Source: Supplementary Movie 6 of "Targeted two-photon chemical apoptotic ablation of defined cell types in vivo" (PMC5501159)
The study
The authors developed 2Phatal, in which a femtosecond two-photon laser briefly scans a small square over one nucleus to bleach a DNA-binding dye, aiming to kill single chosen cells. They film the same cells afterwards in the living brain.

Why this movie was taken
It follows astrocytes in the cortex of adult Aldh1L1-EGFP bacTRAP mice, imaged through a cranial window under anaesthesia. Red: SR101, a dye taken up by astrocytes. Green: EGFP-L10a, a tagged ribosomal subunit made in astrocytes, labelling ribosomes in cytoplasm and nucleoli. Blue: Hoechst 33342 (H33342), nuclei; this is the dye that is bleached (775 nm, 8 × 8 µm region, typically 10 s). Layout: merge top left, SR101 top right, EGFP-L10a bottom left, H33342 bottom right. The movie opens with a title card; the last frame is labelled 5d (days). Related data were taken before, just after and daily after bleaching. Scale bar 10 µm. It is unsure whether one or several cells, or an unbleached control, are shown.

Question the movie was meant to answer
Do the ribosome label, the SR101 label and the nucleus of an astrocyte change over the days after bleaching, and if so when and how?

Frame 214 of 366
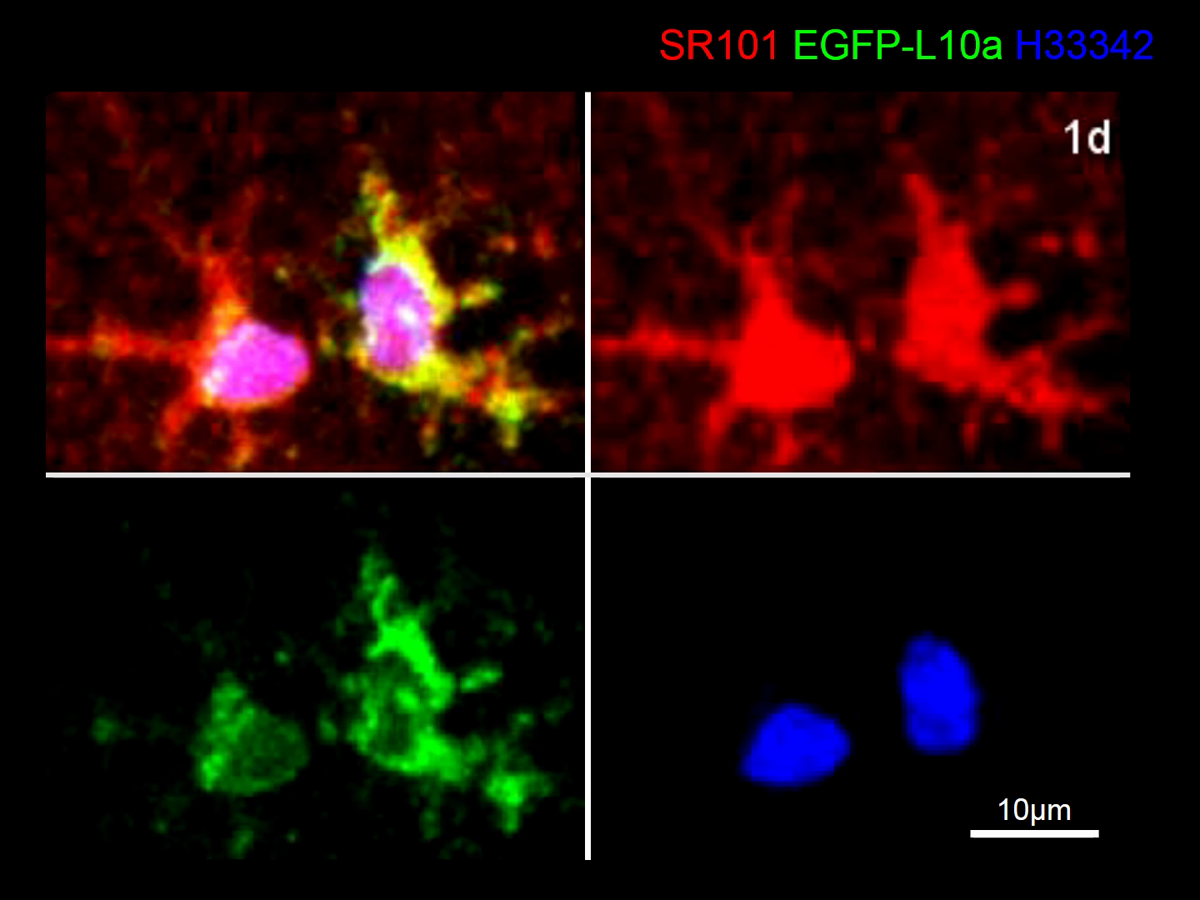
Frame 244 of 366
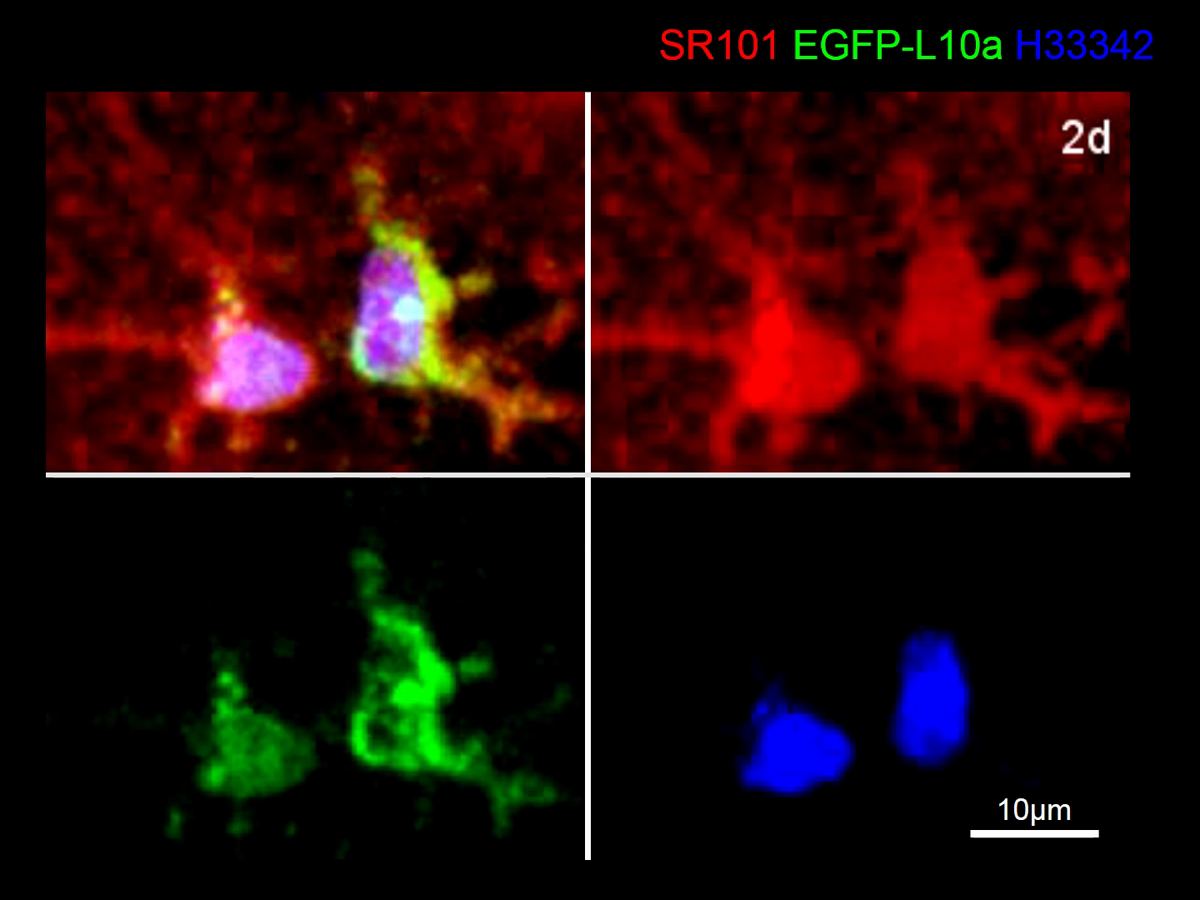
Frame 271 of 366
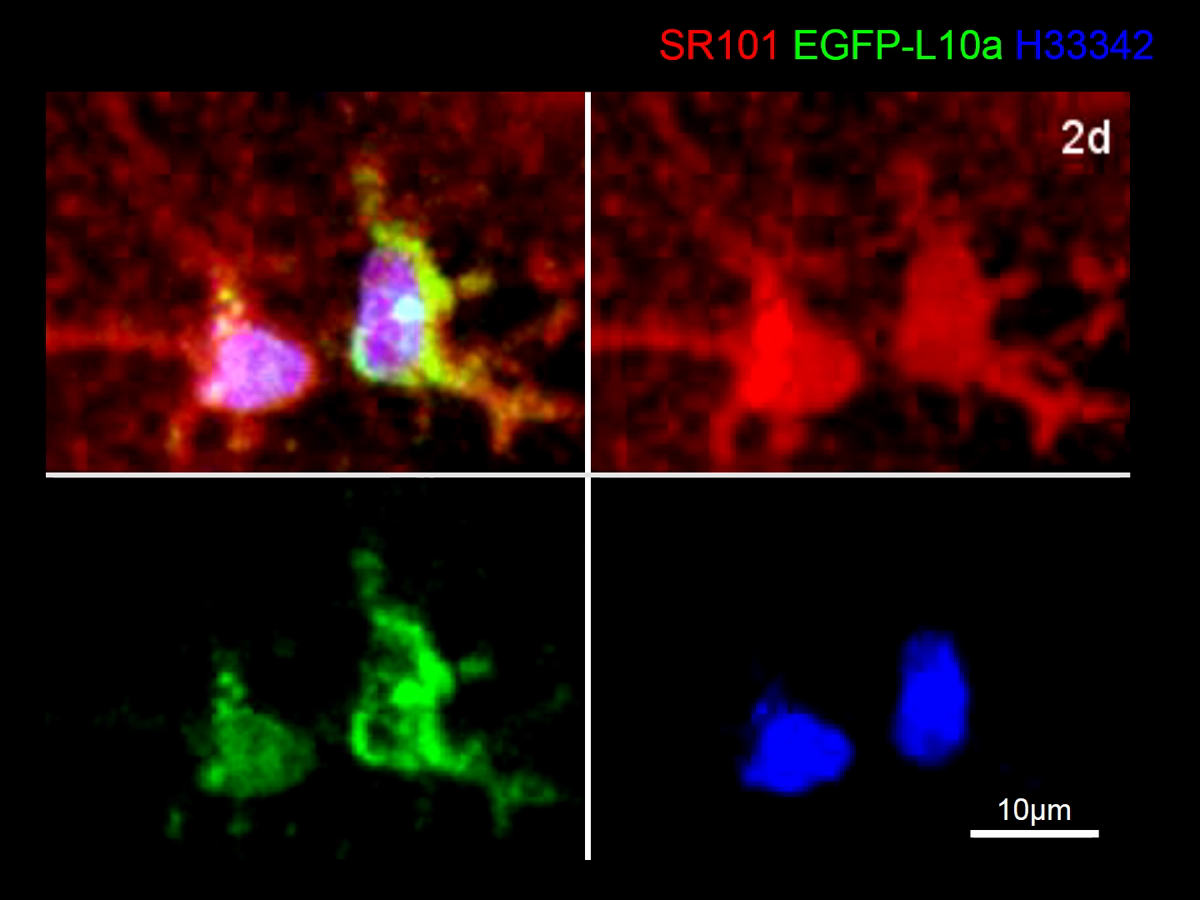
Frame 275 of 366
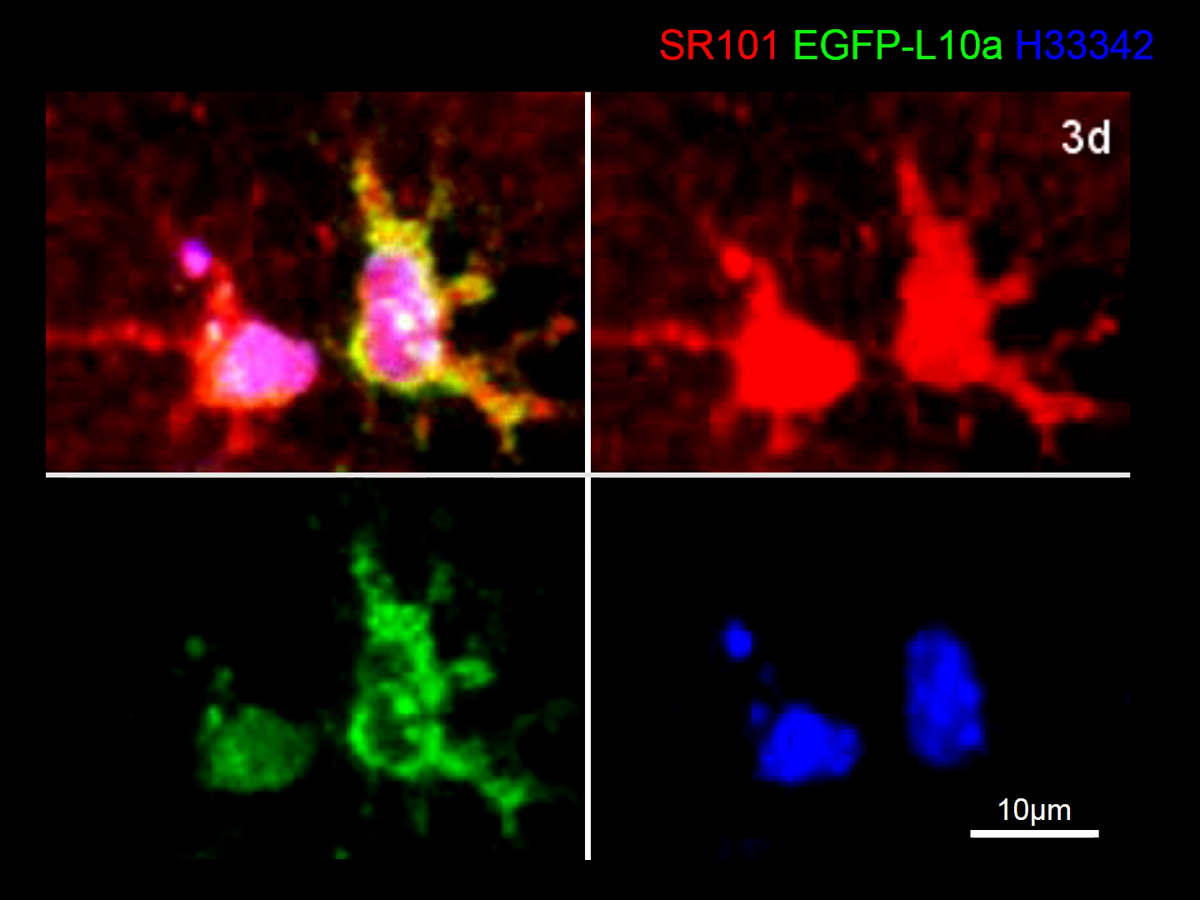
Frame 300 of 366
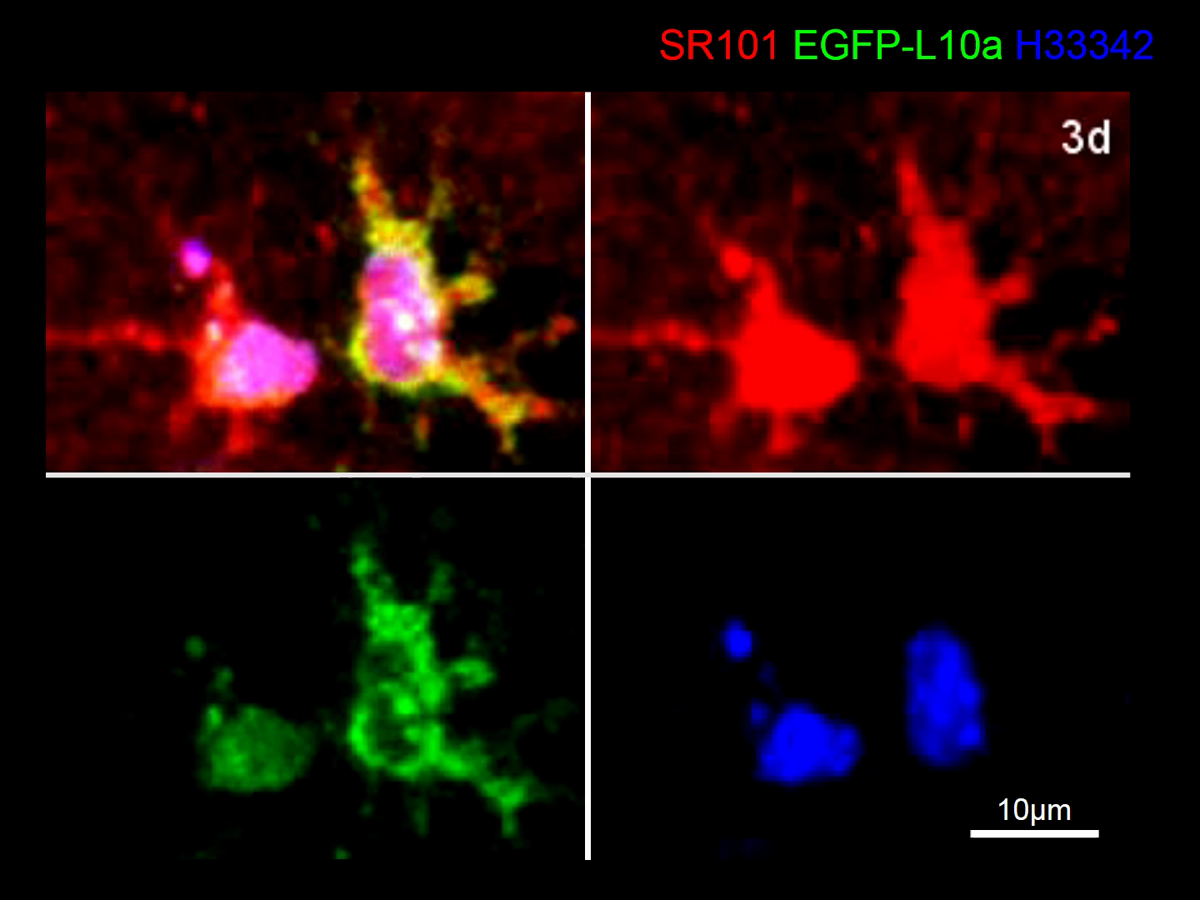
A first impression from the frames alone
Residual ribosomal protein persists over the nucleus with no nucleolus while the cytoplasm empties. Seen: the round EGFP-L10a body present just after bleaching is replaced by a diffuse haze by day one. The haze strengthens by day two and remains through day four, while cytoplasmic and branch label stays low, reversing the neighbour's normal cytoplasm-over-nucleoplasm contrast. Established: unassembled ribosomal proteins are normally degraded in nuclei, and free L10a cannot accumulate easily unless assembly and disposal are disturbed. Inference: nucleolar disruption may leave L10a stranded or re-entering the nucleus, possibly engaging a nucleolar-stress pathway. Out-of-focus cytoplasm is a competing explanation.

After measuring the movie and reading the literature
Ribosome tag lingers in dying cell's nucleus
In the one bleached astrocyte filmed, the tagged ribosomal protein largely leaves the cell body and branches within a day while a faint glow stays over the nucleus for four days, usually without its bright nucleolar spot; the source paper already plots this nucleus-over-cytoplasm shift in 12 cells but does not discuss the nuclear remainder.

What cannot be tested comes first: there is no z-stack, nucleolar marker, p53 stain or FRAP, and my shape test was only half favourable. The film follows 1 bleached astrocyte and 1 unbleached neighbour in seven independent, contrast-clipped images.

In the neighbour, EGFP-L10a is brighter in cytoplasm than over the nucleus on every day (ratio 0.48-0.99), with a bright intranuclear body on most days. In the bleached cell, cytoplasmic EGFP falls from about 200 display units to 56 by day 1 and to 19-42 afterwards, although SR101 still fills the cell. Signal over the nucleus remains at 83-114. Its median rises from 72 to 111 between days 1 and 2 while the neighbour's does not. The round nucleolar body seen just after bleaching is not found on days 1-3; on day 4 a blob appears at one mask threshold and not at another, and the detector often misses the neighbour's body too. So emptying and haze are confirmed, and absence of a nucleolus is only partly confirmed.

Is the haze inside the nucleus? Probably, at about 65%. The remaining cytoplasm is nearly empty, and on days 2 and 4 the nucleus is filled rather than rimmed. On days 1 and 3, however, the rim is brighter in 4 of 8 sectors, so overlying cytoplasm contributes or may do. Leak is unlikely because EGFP does not follow SR101. Hoechst can form a green product, but no green gain is visible straight after bleaching and the rise is a day later; autofluorescence and cleaved EGFP are untested.

The source paper already holds the core. Figure 8f is this cell. Figure 8g plots the nuclear-to-cytoplasmic ratio in 12 bleached against 12 normal cells, rising to about 2.7, not significant on day 1, P<0.0001 on days 2-4. Supplementary Fig. 6e shows a second cell with the same pattern. Supplementary Fig. 2c shows three dyed, unbleached astrocytes keeping the label at 30 days. The passages read speak of ribosomal disassembly and do not discuss nucleolar loss or the nuclear remnant.

Mechanism is untested. Ribosomal proteins accumulate in the nucleoplasm when disposal fails (PMC1885954) and several are released in nucleolar stress, so stranded L10a is plausible. But nuclear signal never exceeds its starting level, so most of the reversal is cytoplasmic loss. What is left as new is a description of the nucleolar change in 2 displayed cells. A z-stack with fibrillarin staining and an EGFP cleavage check would decide it.

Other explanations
Probabilities overlap; more than one can contribute.
1. Cytoplasm above or below the nucleus. For: rim brighter in 4 of 8 sectors on 1d and 3d, bright perinuclear patches. Against: near-empty lateral cytoplasm, domed on 2d and 4d, and on 2d EGFP ratio 4.1 against SR101 228/166 = 1.4. 20% as the main source; likely a contributor on 1d.
2. Leak or freely diffusing clipped EGFP. For: cytoplasm-to-nucleus GCaMP change in dying neurons (Movie 5). Against: a free species should fill the cell as SR101 does; EGFP does not; group SR101 ratio peaks near 1.5 against about 2.7. Clipping inflates the gap. 10%. A clipped fragment retained in the nucleus is not excluded.
3. Optical: Hoechst bleed-through or green photoproduct, SR101 bleed-through, autofluorescence. For: Hoechst 33258 photoconverts to a green form; haze matches nucleus. Against: 775 nm for H33342 and 900 nm for GFP, though sequential only 'in some cases'; no visible green gain straight after bleaching in either cell, though saturation weakens this in the movie cell; green-blue correlation -0.19 to 0.23 in the target nucleus, weak because Hoechst is near saturation; an SR101-bright EGFP-negative cell stays red. Autofluorescence untested. 15%.
4. Display rescaling. Against: steady neighbour; target cytoplasm and nucleus move oppositely 1d to 2d. 5%.
5. Nucleolus present but out of plane or displaced. For: threshold-dependent blob on 4d and detector misses the neighbour's body on most days. Against: not seen on 1d-3d, nor in the figure cell on 1d-3d. 20%.

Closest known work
Nearest: PMC5501159 (source, opened): same cell, same ratio, 12 cells. Left as new: only naming the nucleolar loss and the nuclear remnant, on 2 displayed cells.
PMC1885954 (opened): nearest mechanism. RPL27-GFP in HeLa; unassembled ribosomal proteins are degraded in the nucleoplasm and accumulate there on proteasome block, more if rRNA synthesis is blocked first. Same: diffuse nucleoplasmic ribosomal protein. Differs: drugs, hours, cell line, stable cytoplasmic pool.
PMC5297773 (opened; review): several ribosomal proteins move to nucleoplasm in nucleolar stress and bind MDM2; no passage retrieved on RPL10A. Differs: no in vivo series or cytoplasmic loss.
PMC4897761 (opened): depleting some large-subunit proteins disrupts nucleoli and raises p53. Differs: depletion screen.
PMC4246133 (opened): green photoproduct of Hoechst 33258, basis of the artefact rival.
PMC3595268 and PMC5133708 (not opened, abstracts): UV or oxidation releases nucleophosmin from nucleoli; different protein.

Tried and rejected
Results against my reading: sector test not domed on 1d or 3d, enclosed blob on 4d at one threshold, detector missing the neighbour's nucleolus on most days; max/median score failed to separate target from neighbour; target variation on 1d not lower than the neighbour's; nuclear mean never exceeds its pre-bleach value. My earlier statement that the nucleolus is absent on four consecutive days is narrowed to 1d-3d.
Rejected: counting frames as repeats; treating raw ratios as true values; Movie 5 as a repeat (neurons, minutes, calcium-dependent signal). Searches returned no separate report of EGFP-L10a nuclear persistence after 2Phatal. Supplementary Fig. 6e was judged by eye.

